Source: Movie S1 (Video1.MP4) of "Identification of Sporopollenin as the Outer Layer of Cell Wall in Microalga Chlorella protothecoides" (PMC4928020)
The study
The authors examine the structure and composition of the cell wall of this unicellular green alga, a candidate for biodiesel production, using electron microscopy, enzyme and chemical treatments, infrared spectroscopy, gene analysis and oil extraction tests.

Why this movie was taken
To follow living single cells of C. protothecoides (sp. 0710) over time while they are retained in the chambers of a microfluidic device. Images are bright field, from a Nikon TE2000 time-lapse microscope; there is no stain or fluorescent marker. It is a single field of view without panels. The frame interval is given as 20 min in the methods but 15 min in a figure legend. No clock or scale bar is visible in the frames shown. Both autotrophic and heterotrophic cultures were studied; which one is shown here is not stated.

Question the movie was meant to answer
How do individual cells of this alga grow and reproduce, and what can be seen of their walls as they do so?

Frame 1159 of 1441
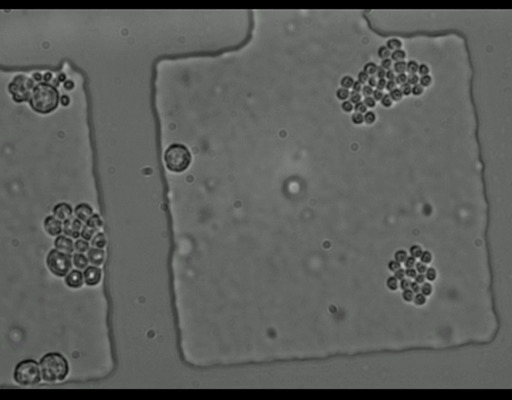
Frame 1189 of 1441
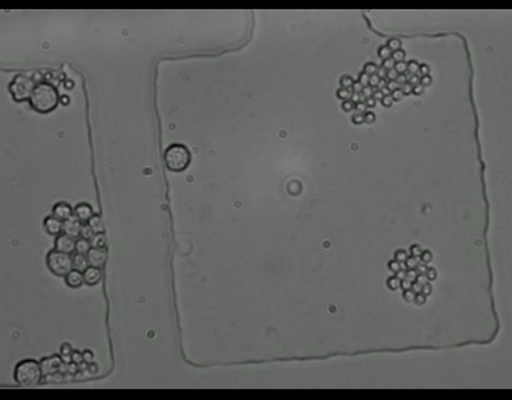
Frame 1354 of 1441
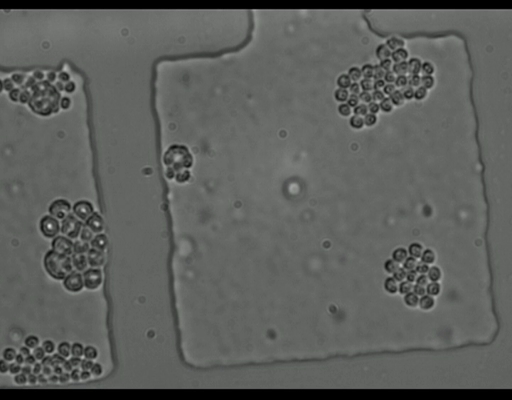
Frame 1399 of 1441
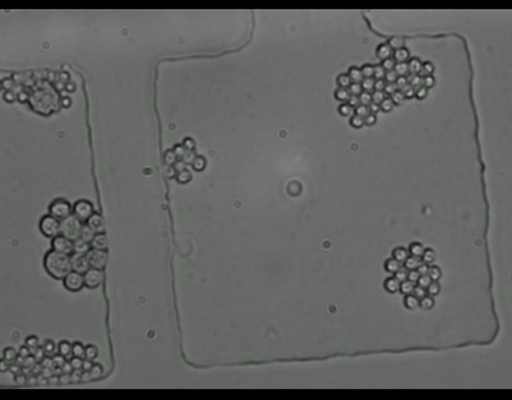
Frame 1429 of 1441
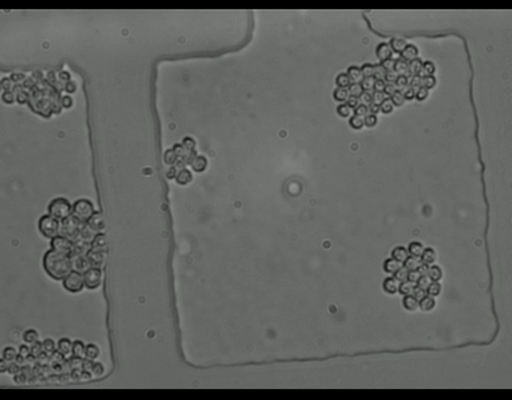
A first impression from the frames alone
Mother-cell opening and brood dispersal are separate steps, hours apart in some cells and within one exposure in others. Seen: the side-wall cell first pushes out one daughter-sized bulge at the side facing the chamber wall. By 1347 it shows two outside daughters and a packed rosette, and between 1388 and 1399 the rosette falls apart at once. The upper small-chamber mother keeps a compact mass from about 1102 to 1347, then scatters by 1354. By contrast, both middle mothers, the large chamber's upper pair and the isolated cell went from round cell to loose clutch in about one exposure. Inference: a first local breach and a later loss of whatever binds the brood may be two distinct processes, for example rupture of one wall layer followed by dissolution of a remnant. Adhesion between daughters remains an alternative. Gradual loss of stickiness fits sudden collective dispersal less well.

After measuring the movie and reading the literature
Some algal mothers release daughters in two stages
In 3 of 10 mother cells of a green alga, the cell first let out only one or a few daughters, held the rest together for 1.5 to 4.25 hours, and then let them spread within one image step, while 5 of 10 emptied in a single step.

What holds a brood of algal daughters together after the mother has opened cannot be settled from this movie: no wall was labelled, and no enzyme, inhibitor or flow test was made. What can be counted is how release proceeds.

Ten founder cells of Chlorella protothecoides are followed over 96 exposures, each held as 15 identical frames. Five empty within one exposure step, 15 min by the figure legend. Three are clearly staged. The side-wall cell lets one daughter out at frame 1204, a second at 1309, and holds the rest as a rosette until they spread at 1399, 3.25 h after the breach. The outer lower cell takes 1.5 h and the outer upper 4.25 h. One more is probably staged, and the inner upper cell opens without dispersing before the end. A one-step clutch also keeps a small ring of daughters, so the classes grade into each other. Stage movement does not explain the side cell's spread: the field moves 0.2 px and other clusters stay still.

I tested whether the held brood keeps the mother's outline. In two of three staged cells it does: radius 12.2 to 13.0 px in the side cell and about 15.5 px throughout in the outer lower cell, with no fit once the brood spreads. In the third it does not: the outer upper cell drops from 13.2 to 6.7 px at its first release, leaving a lobe with an unbroken rim until it, too, comes apart. The side-cell rim also weakens and scallops.

My best reading, at about 55%, is a torn mother wall that goes on holding part of the brood. The paper's micrographs show a thin mother wall still around a daughter, and released clutches do not spread further on their own, which argues against simple loss of stickiness. Daughter adhesion remains at about 20%, helped by the third cell. Two separate wall-loss processes, the first reader's proposal, stand at about 15%: one wall tearing in stages gives the same pictures. Confinement may contribute, but all staged cells were both late and in contact with something.

The source paper says only that the mother wall ruptures and daughters emerge, and pictures a one-step case. The nearest paper opened shows disrupted walls with autospores still inside, and daughter-joining threads, in fixed cells of other algae; continued breakdown of the remnant after hatching is known in Chlamydomonas. What is left as new is the live timing in 3 of 10 cells, a modest case of a known kind.

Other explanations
1. Two distinct processes (break of one wall layer, later dissolution of another). For: the wall has two layers in the paper, and the mother wall in Fig 2C looks thinner than the daughter wall. Against: no layer is resolved here; 5 of 10 cells show one step; delays scatter from 1.5 to 4.25 h; a single tearing wall predicts the same images. About 15%.

2. Adhesion between daughters, lost later. For: threads join Coelastrella daughters in the autosporangium and are absent in maturing cells; the outer upper remainder is lobed and no longer has the mother's outline; a ring of daughters stays together in a one-step clutch. Against: 2 of 3 staged cells keep the mother radius, and the spread is abrupt among cells that otherwise stay put. About 20%.

3. Outside obstruction or crowding alone. For: all 3 staged cells touch a wall, floor or neighbour. Against: the side rosette stays packed for 13 exposures although its right side, where a daughter finally goes, is open. About 8%.

4. Stage jolt, flow step or focus artefact. Against: no matching shift, other clusters still. Flow was not recorded, so a weak pulse is not fully excluded. About 2%. Two one-step releases share one exposure (1009 to 1024); with 10 releases in 96 exposures one coincidence is not surprising (inference).

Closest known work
NEAREST: PMC13238346 (passages read), TEM of Coelastrella and Chlorella vulgaris: a disrupted mother wall with autospores still inside, a single daughter with its mother wall still attached, and threads between Coelastrella daughters lost later. Same: brood and wall stay associated after rupture; adhesion is also offered. Differs: fixed cells, other species, no timing. Left as new: only the live timing, 3 of 10 cells, in C. protothecoides.

PMC11638089 (read whole): commentary; Chlamydomonas proteases free the daughters and go on breaking down the remaining parental wall; slow hatching gives palmelloids. Differs: cellulose-free wall, ciliated alga. The primary paper was not opened.

PMC10250200 (passages read): daughters retained in a mother wall in many green algae. Differs: no staged dispersal.

PMC11294638 (passages read): low calcium blocks autospore liberation in Chlorella sorokiniana. Differs: no partial opening.

PMC5908957 (passages read): suggests resistant walls hinder autospore release, and that pectin may hold daughters together. PMC8759652 (passage read): C. vulgaris wall layering only. Older Chlorella wall papers outside the open collection were not available.

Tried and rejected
Stage jolt or drift: rejected. Events cannot be timed better than one exposure because frames are repeated.

Results against my reading: the prediction that every staged brood keeps the mother's outline failed in the outer upper cell (13.2 to 6.7 px). The rim weakens and scallops in the side cell (weakest point 44 to 32). Rim fits fail or are poor at exposures 84, 85, 87 of the outer lower cell, and at 67, 72, 90 of the side cell in the first version.

Mother size as cause: the staged side cell is smaller (12.2 px) than the one-step isolated cell (13.2-13.5 px), but the one-step middle upper cell is smaller still (10.4 px), so size does not separate the classes.

Segmentation fails at exposures 81 and 86 through defocus; convex area was used. No empty mother wall is visible after release; a thin wall may be invisible in bright field, so this counts for neither side. Ten searches found no time-lapse of staged autospore release.

